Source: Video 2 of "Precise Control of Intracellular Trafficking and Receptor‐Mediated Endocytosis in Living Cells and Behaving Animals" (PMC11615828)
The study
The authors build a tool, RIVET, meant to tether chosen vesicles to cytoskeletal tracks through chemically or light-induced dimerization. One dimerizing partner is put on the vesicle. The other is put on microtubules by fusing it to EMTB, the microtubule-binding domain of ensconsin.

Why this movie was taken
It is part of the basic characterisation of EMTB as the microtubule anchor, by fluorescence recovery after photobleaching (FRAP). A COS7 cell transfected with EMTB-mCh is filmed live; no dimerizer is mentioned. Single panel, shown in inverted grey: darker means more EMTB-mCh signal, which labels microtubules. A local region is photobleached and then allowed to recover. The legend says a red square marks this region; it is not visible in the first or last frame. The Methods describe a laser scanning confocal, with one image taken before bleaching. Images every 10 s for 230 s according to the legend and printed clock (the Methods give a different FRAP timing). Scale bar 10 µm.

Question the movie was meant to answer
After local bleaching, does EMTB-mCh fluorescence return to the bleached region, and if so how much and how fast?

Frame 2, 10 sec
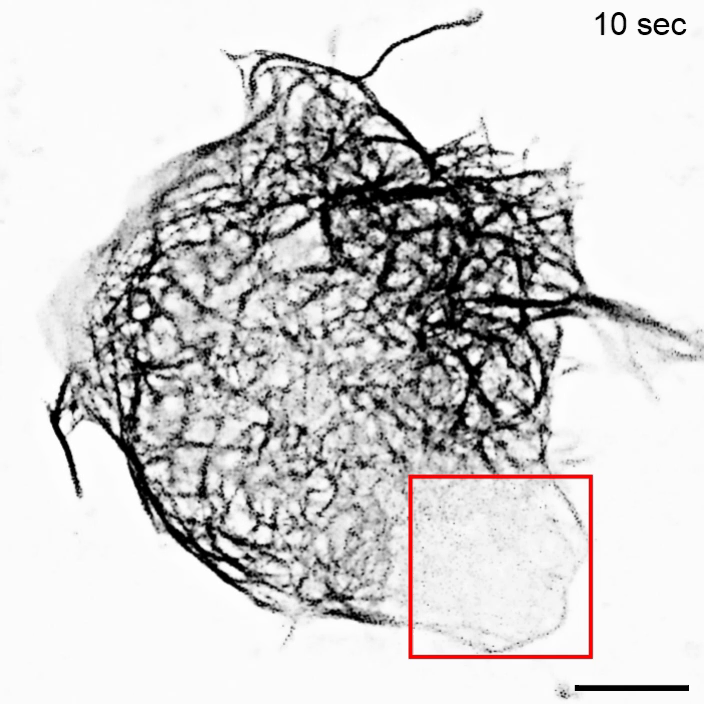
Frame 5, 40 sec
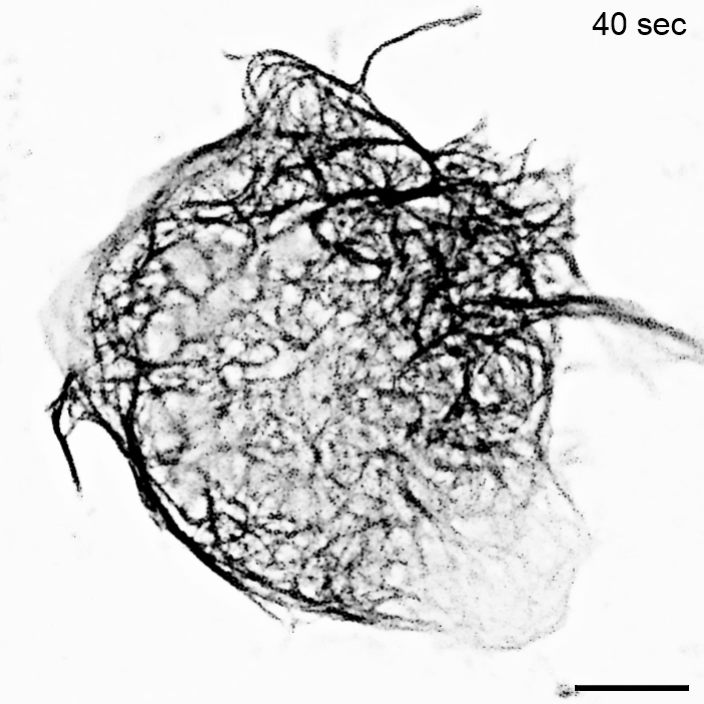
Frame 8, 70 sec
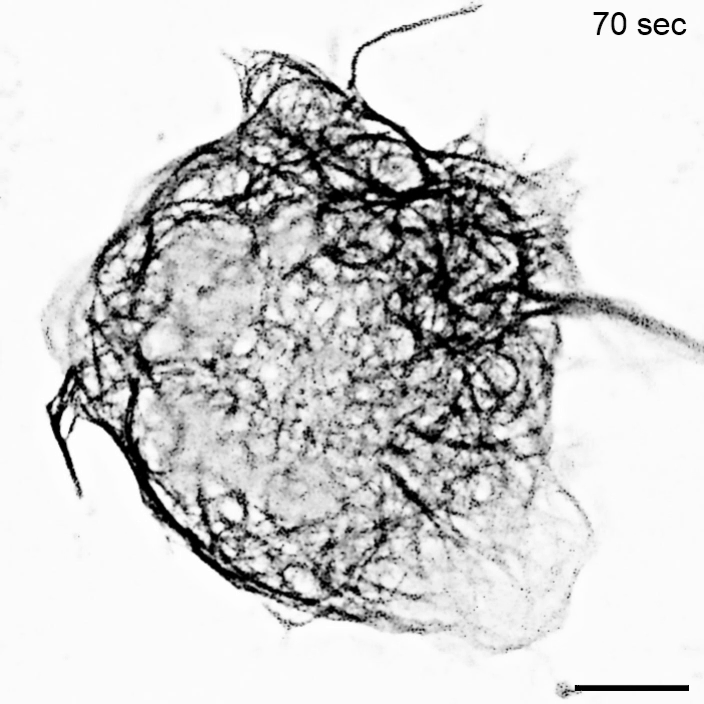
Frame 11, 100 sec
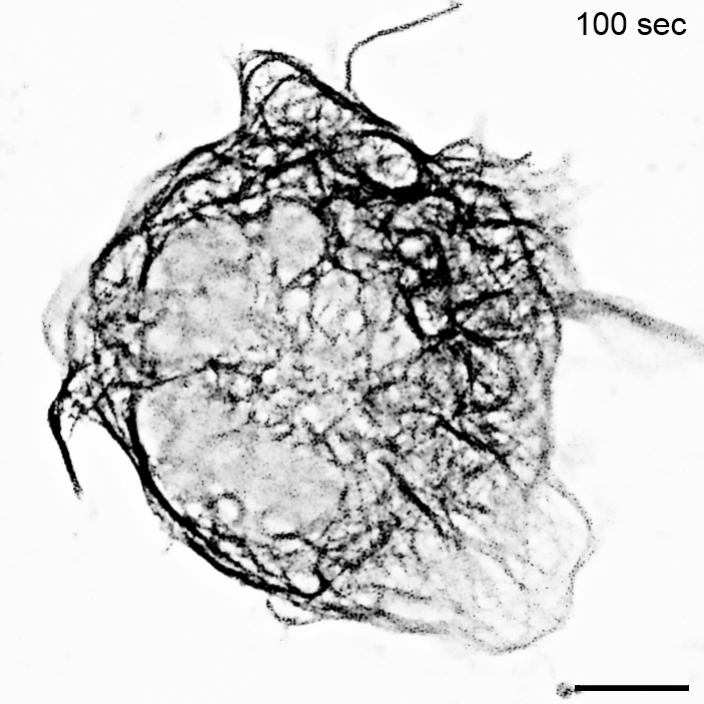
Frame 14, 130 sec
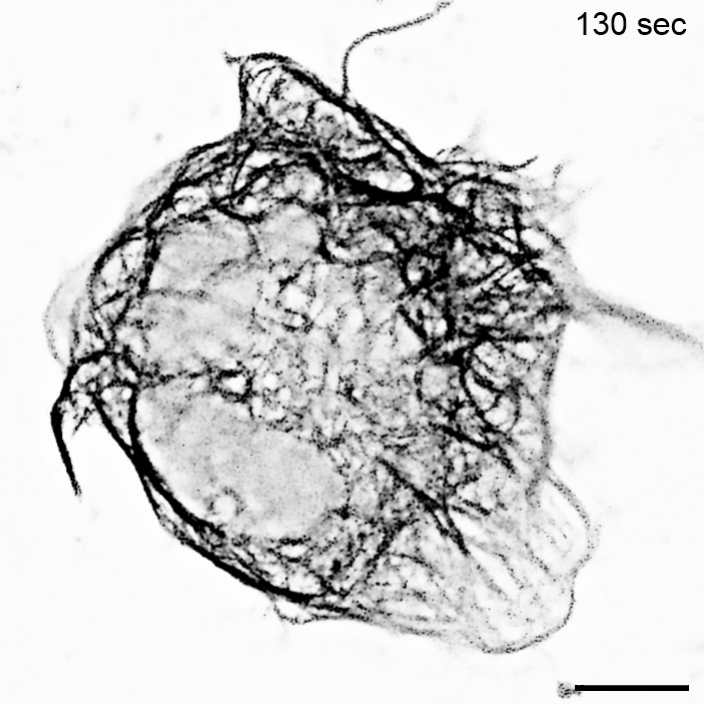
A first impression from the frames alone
Nearly straight recovery with no obvious fast phase: bound-pool buffering or non-exchange contributions. Seen: the bleach removes haze as well as filament label, and the lobe is still very pale at 20-30 s. It then fills from the cell-body side over minutes, at an almost constant rate (about 50% of the 0 s level at 100 s, 81% at 230 s). Known: a freely diffusing soluble protein would normally refill a region this size in seconds to tens of seconds, and an N-terminal MAP7 (ensconsin) fragment exchanges on single microtubules in seconds. Inference: the free EMTB-mCh pool may be small, and the dense microtubule mesh may repeatedly capture molecules, so apparent diffusion is very slow. If so, recovery time reports microtubule density and lobe geometry more than anchor residence time, which matters for RIVET. A straight rise, rather than a flattening one, also fits filament sliding or focus drift adding signal.

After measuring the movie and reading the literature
Bleached microtubule label refills inward, not everywhere together
In the one cell filmed, after a large corner is bleached the microtubule label comes back first near the cell body and later further out, over minutes, so the early refill time there reflects how far molecules must travel as well as, or more than, how long each one stays attached.

This rests on one bleached cell; no other movie repeats the experiment. Bleach size, fast imaging and a tubulin reference could not be tested, and the one available test of microtubule density came out negative.

EMTB-mCh labels microtubules, and a 16 µm corner of a COS7 cell was bleached. The lobe refills slowly, as the reader said: 0.19 of its original signal at 10 s, 0.27 at 30 s, 0.48 at 100 s, 0.81 at 230 s. The whole-box curve is nearly straight but measurably curved.

The informative fact is spatial. Within 2 µm of the cell body the 30% rise takes 30 s; 8-10 µm in, 110 s. The same measure on simulated uniform recovery shows no lag, and across 99 tiles the early distance effect survives at fixed pre-bleach brightness (partial rank correlation -0.42). It fades late.

If only unbinding set the pace, every strip should rise together. Over the first 60 s slow diffusion (D 0.35 µm²/s) fits with error 0.048 against 0.087 for uniform exchange, and still better without the innermost strip. D is loose, 0.15-0.7, depending on the bleach halo and time window. Free protein at 10 µm²/s would have half-filled the lobe in 10 s. Repeated capture and release is the natural reason, but is inferred: fast and slower off-rates fit alike. MAP7's N domain exchanges in 2.6 s on single microtubules in COS cells, which is compatible.

Several results go against the reading. Over 130 s no constant D fits well, and adding uniform exchange helps. Local density does not predict fractional recovery, so the reader's density claim is unsupported. A fast phase is not excluded: the first 10 s are unseen, an even haze is already present, and haze elsewhere fell 26% across the bleach. Focus changed, so late amplitudes, including the apparently complete corrected recovery, are not trustworthy. Filaments move about 0.2 µm per 10 s without consistent inward flow, too little to be the main source, though long jumps could be missed.

The paper's Fig. S2 plots slow recovery for 15 cells and reads it as 62.9% immobilised; it does not discuss the front or geometry. This cell is at 0.63 raw recovery at 170 s and still rising, so here 'not yet recovered' is not 'immobile'. The group curve is lower and flatter, so this cell is not typical and a slowly exchanging fraction may exist in others.

Diffusion-coupled FRAP is established theory. What is left as new is its likely appearance for the RIVET anchor in one cell: a caution, not a correction.

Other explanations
1. Recovery set by slow unbinding, uniform in space (about 10% as main cause; plausible as an added term). For: single exponential describes the box average; a uniform term improves the 130 s fit; full-length MAP7 has t1/2 113 s in COS cells. Against: strips should rise together and do not; best 60 s RMSE 0.087 vs 0.048.
2. Filament sliding, bending or ingrowth carrying unbleached label (about 10% as main cause; some contribution likely). For: a thick bundle extends into the box, and the mesh remodels (pattern correlation 0.81 at 10 s lag, 0.45 at 100 s). Transport of any kind would also give a front. Against: median optical-flow shift 0.17-0.26 µm per 10 s, about 0.001 µm²/s if random, and mean flow at the edges changes sign (range -0.14 to +0.19 µm). Optical flow at 10 s sampling can miss long jumps.
3. Focus change adding signal (about 10% as main cause; likely for late amplitude). For: speck, fibre blur, outermost zone above pre-bleach level, and the late faster-than-model rise. Against: does not predict an ordered inward lag in the first 60 s.
4. Brightness or display differences between strips producing a false front (<3%): distance and pre-bleach brightness are correlated (-0.54), but the distance effect survives at fixed brightness.

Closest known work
NEAREST: PMC6133550 (passages opened). MAP7 fragments by FRAP on single microtubules in low-expressing COS cells: N domain t1/2 2.6 s, koff 0.27/s, 74% recovery; full length t1/2 113 s, 38%. It quotes Bulinski 2001 (about 4 s, TC-7 cells; original not found in PMC). Same: protein family, COS cells, FRAP. Different: small bleach on single microtubules, so no inward lag across a lobe. 
PMC5507856 (opened in part): GFP-DCX in COS-1, near-complete recovery in 20 s in a small ROI, no significant difference between thick and thin bundles. Same kind of assay, other MAP; agrees with the absent density effect here. 
PMC6451077 and PMC8205911 (passages): reaction-diffusion FRAP theory, including effects of diffusion during bleaching and a regime where only effective diffusivity is estimable. Same principle, not EMTB. 
LEFT AS NEW: a spatial lag in EMTB recovery in one cell, and an early apparent diffusivity for it. Ten searches found no spatial analysis of EMTB FRAP; PMC only.

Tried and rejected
Straight line as best description: rejected by AICc. Uniform exchange alone: fits the first 60 s worse than diffusion with or without the innermost strip. Filament transport as main source: measured flow small and not consistently inward, not fully excluded. Whole pool diffusing freely at 10 µm²/s: far too fast. 'Fast phase excluded': not accepted. Density dependence: tile test found none at fixed distance; D inversely proportional to density fits no better over 60 s (0.047 vs 0.048) and only slightly over 130 s (0.082 vs 0.089). First estimate of D (0.3): depends on how the halo is treated, so widened to 0.15-0.7. Suspected text/figure mismatch over 62.9%: only PDF text order. Video 3 as control: no bleach.

